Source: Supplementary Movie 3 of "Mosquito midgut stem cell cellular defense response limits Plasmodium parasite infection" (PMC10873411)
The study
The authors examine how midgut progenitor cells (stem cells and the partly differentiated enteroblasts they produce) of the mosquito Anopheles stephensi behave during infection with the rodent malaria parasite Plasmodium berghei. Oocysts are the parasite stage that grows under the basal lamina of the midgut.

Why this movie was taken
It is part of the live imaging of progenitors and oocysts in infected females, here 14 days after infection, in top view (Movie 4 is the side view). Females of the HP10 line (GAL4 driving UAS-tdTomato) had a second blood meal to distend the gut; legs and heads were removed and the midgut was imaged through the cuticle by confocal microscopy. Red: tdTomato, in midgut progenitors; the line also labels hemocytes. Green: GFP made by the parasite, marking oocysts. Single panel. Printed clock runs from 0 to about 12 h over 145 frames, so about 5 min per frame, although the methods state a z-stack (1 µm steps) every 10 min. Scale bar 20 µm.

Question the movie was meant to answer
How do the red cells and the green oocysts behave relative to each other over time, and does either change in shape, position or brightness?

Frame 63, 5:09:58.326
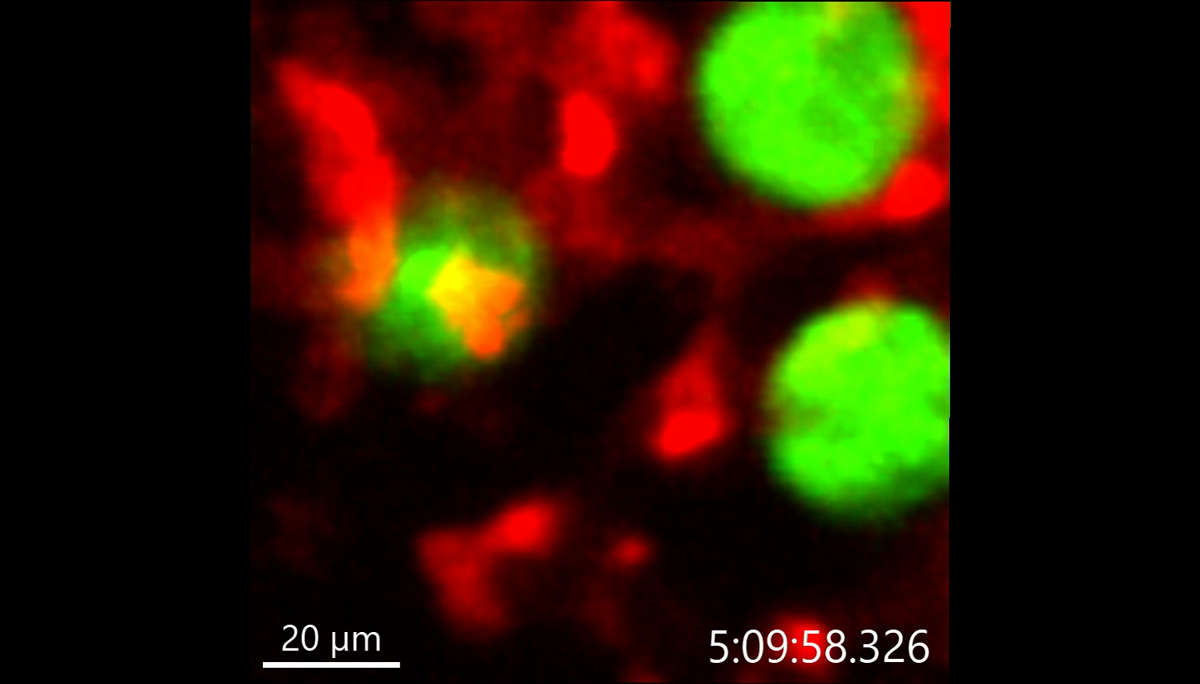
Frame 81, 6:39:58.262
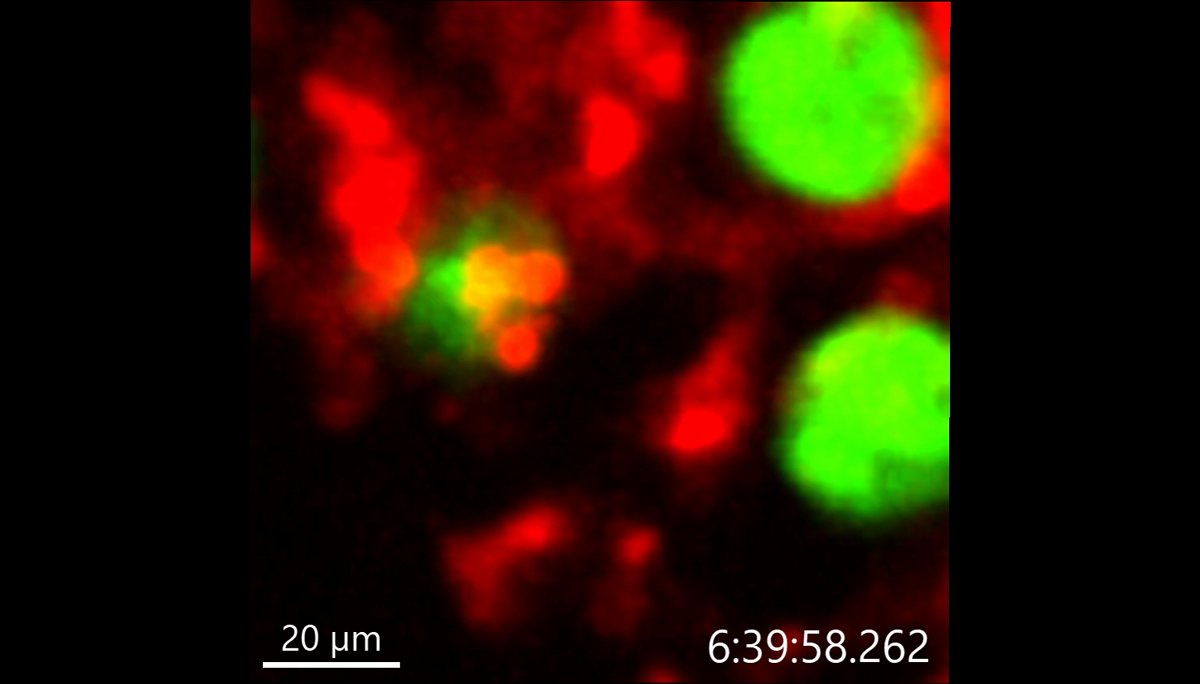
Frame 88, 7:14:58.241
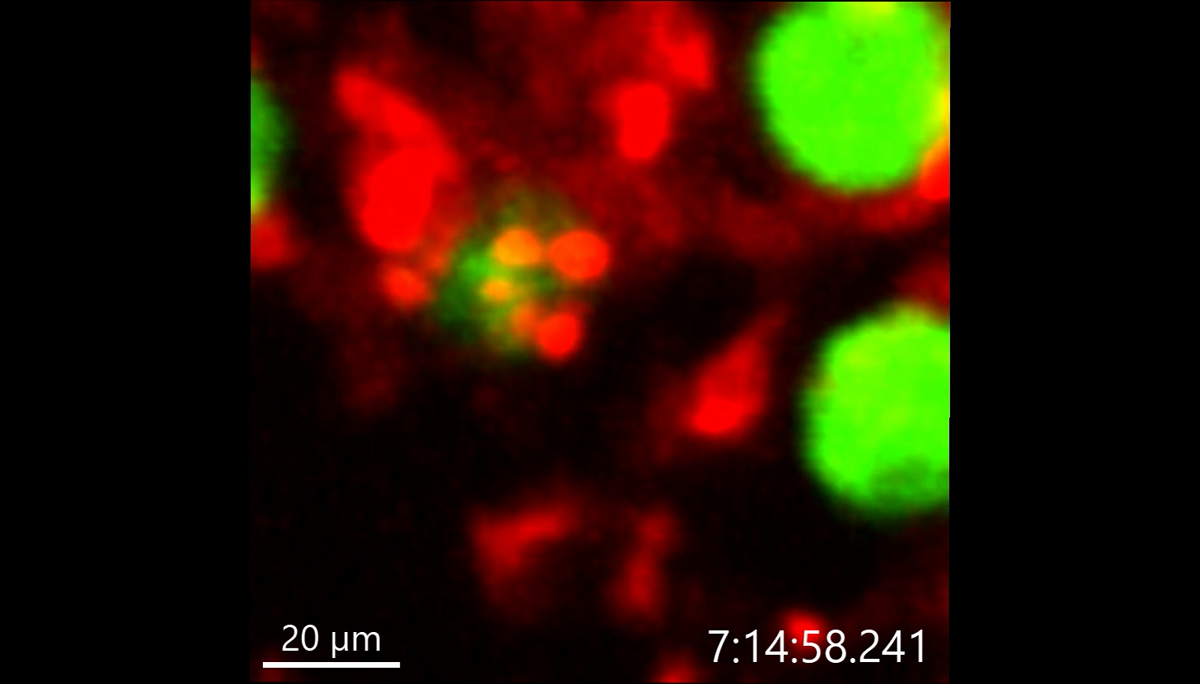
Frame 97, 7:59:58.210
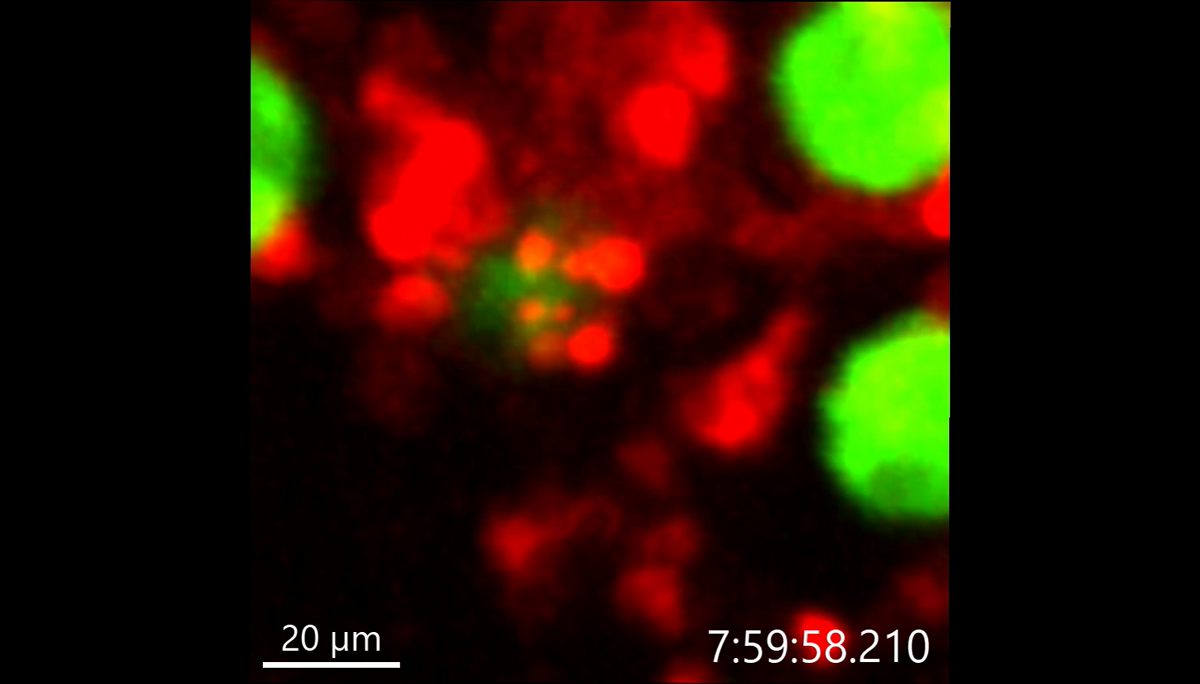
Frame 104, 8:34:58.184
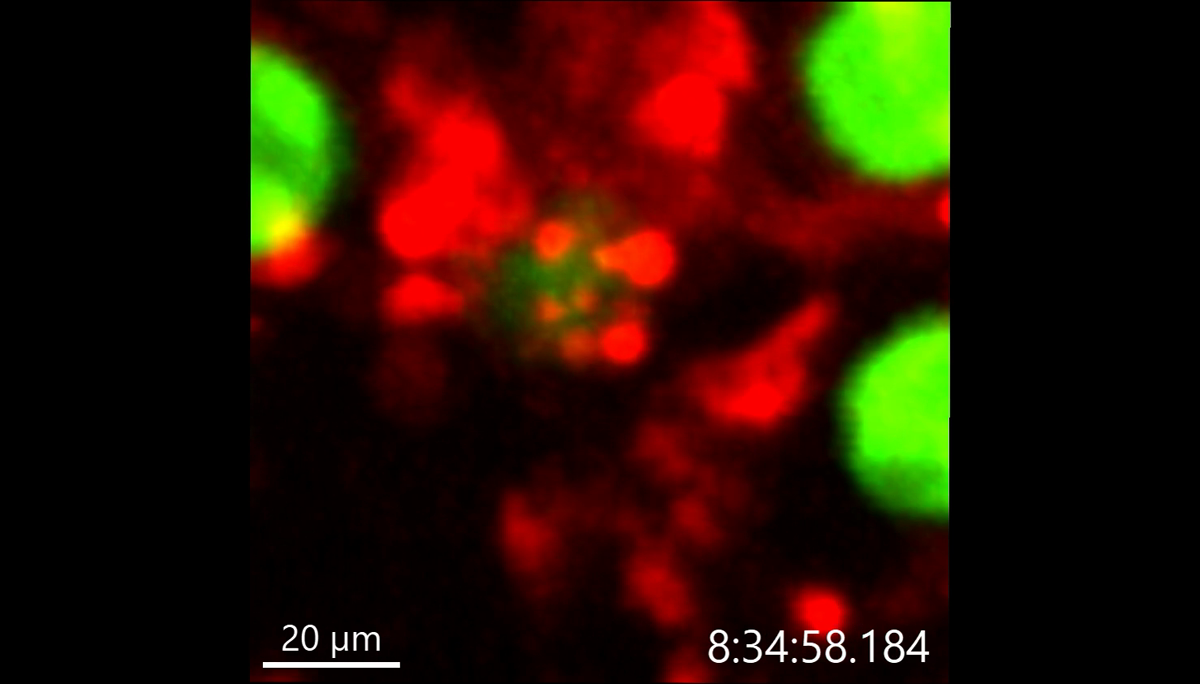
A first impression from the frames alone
Lobes at the oocyst carry a GFP component that distant tdTomato cells lack, and it fades over hours. Seen: lobes on the parasite show strong combined GFP and tdTomato at 5:10–6:50. They keep a weaker GFP component at 8:30–12:00, even in bodies at or near the edge of the faint residue. Equally bright tdTomato cells elsewhere show no GFP, so bleed-through of tdTomato into the GFP channel is unlikely. The GFP share of the lobes falls gradually. Inference: cells may have taken up parasite cytoplasm and be quenching or degrading it. Known: GFP dims in acidic compartments. Superposition with residue above or below them remains the main alternative, especially early on.

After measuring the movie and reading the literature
Green tint of red cells is overlap
Red mosquito gut cells around a dying malaria oocyst look partly green from above because they lie over the fading parasite; in the side view of the same event, 31 of 32 sightings of red bodies beside it after about 7 hours show essentially no green.

The deciding test, raw single optical planes, is not available. What can be tested goes against the idea that red lobes around a collapsing oocyst hold parasite GFP which fades inside them.

The sighting itself holds for this one oocyst. Red bodies over the target are green-tinted (28-161 at frame 88), equally bright ones clear of any oocyst are not (0.2-0.4), so bleed-through is excluded; the tint falls with time.

The tint does not follow the lobes. The green channel alone is a smooth, fading ball. In 26 body sightings from frame 88 to 144, green inside the body was ordinary for its depth in the residue: mean rank 0.51, none above 0.95, two below 0.05. Depth-matched differences by period run from -10% to +14%, within or close to the scatter from rotating the mask (SD 7-11%). Added artificial lobe GFP of 20% shifts the red-green correlation by 0.19-0.35, so a modest signal would show, though 10% might not.

Some measurements lean the other way. Green is higher inside than in a simple surrounding ring in 17 of 26 sightings, one small central body ranks 0.94-0.95 late on, and lobes fade slightly faster than the rest (2.6 h against 3.3 h). The ring and fade comparisons are not depth-matched.

The side view of the same event, Movie 4, carries most weight. Red bodies sit basally and along the flanks of a green cone that retreats toward the lumen. From frame 88, 31 of 32 sightings of bodies beside it read below 1, while the residue reads 61 at frame 88 and 24 at 120. Earlier it is less clear: green covers 45% of one flanking body at frame 45 and 8% at 75, on its oocyst side. Blur or brief uptake could each do that.

A red body over an intact oocyst in Movie 3 takes the same tint (7 of 7 frames). In the day-10 pair, Movies 1 and 2, red cells stay red and lose their green as the oocyst goes. These are at most two events in all.

Superposition is therefore the best account (about 92%), with blur helping early. Why the oocyst loses GFP, and whether each red body is progenitor or hemocyte (the line labels both), is untested.

The paper agrees: it reads the live movies as lysis toward the lumen, and rests uptake on fixed tissue (Fig. 4C-H, Supplementary Fig. 8). Uptake by these cells is reported there; this movie does not show it. The first reader named superposition as the main alternative.

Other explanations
1. Uptake of parasite cytoplasm then quenching or digestion (first reader), about 5% as a visible contribution. For: GFP fragments inside progenitors in fixed guts (Fig. 4C-E, Supplementary Fig. 8); early green in one flanking body of Movie 4; inside above ring in 17 of 26; slightly faster lobe fade. Against: no lobe-specific green at matched depth (0 of 26), 31 of 32 bodies without green in side view, none kept in Movies 1 and 2. Fully quenched or trace GFP is not excluded.
2. Axial blur or mixing at the contact, about 3% as the main cause, but a likely helper at frames 45-75, when green touches only the oocyst side of the flanking body. Not separable from 1 in those frames.
3. tdTomato bleed-through: excluded by distant bodies with G 0.2-0.5.
4. Bleaching as cause of the fade: unlikely. Neighbouring intact oocysts in Movie 4 stay bright (right-hand one 146 to 149, left-hand one 127 to 119, target 97 to 16, frames 63-145), but saturation in the neighbours could hide some bleaching.
5. Some red bodies may be hemocytes, which this line also labels (Supplementary Fig. 1). Cell identity is untested and does not affect the overlap result.

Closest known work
Nearest: PMC10873411 (source, opened): same event; lysis toward the lumen live, and uptake of GFP-positive fragments by tdTomato cells in fixed guts. Left as new: only the negative measurement that this live movie does not show that uptake. 
PMC12695668 (opened, passages): parasites interact with, or may be inside, progenitors at 36 h during crossing; not oocyst elimination. 
PMC10721906 (opened, passages): capsules weaken and collapse during sporulation; no host-cell uptake in the passages read. 
PMC5540282 (not opened, search abstract): late-phase responses limiting oocyst survival need hemocyte function, mechanism unknown. 
PMC11024195 (not opened, search abstract): a probe separating engulfment from acidification, the kind of tool the uptake idea would need.

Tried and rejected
Lobe excess of +14% at frames 104-124 as retention: 11% of rotated masks do as well, and Movie 4 shows none then. Inside above ring in 17 of 26: disappears when depth is matched (mean rank 0.51). Lobe/non-lobe ratio falling from 1.15 to 0.87 as quenching: not depth-matched, and lobes come to lie nearer the edge or outside the residue. My first statement that Movie 1's remnant averaged 71 at frame 90 included about 1,319 px of overlay; corrected to about 49. Large body G near x 250-310 in Movie 4 from frame 95 is red over the left intact oocyst.

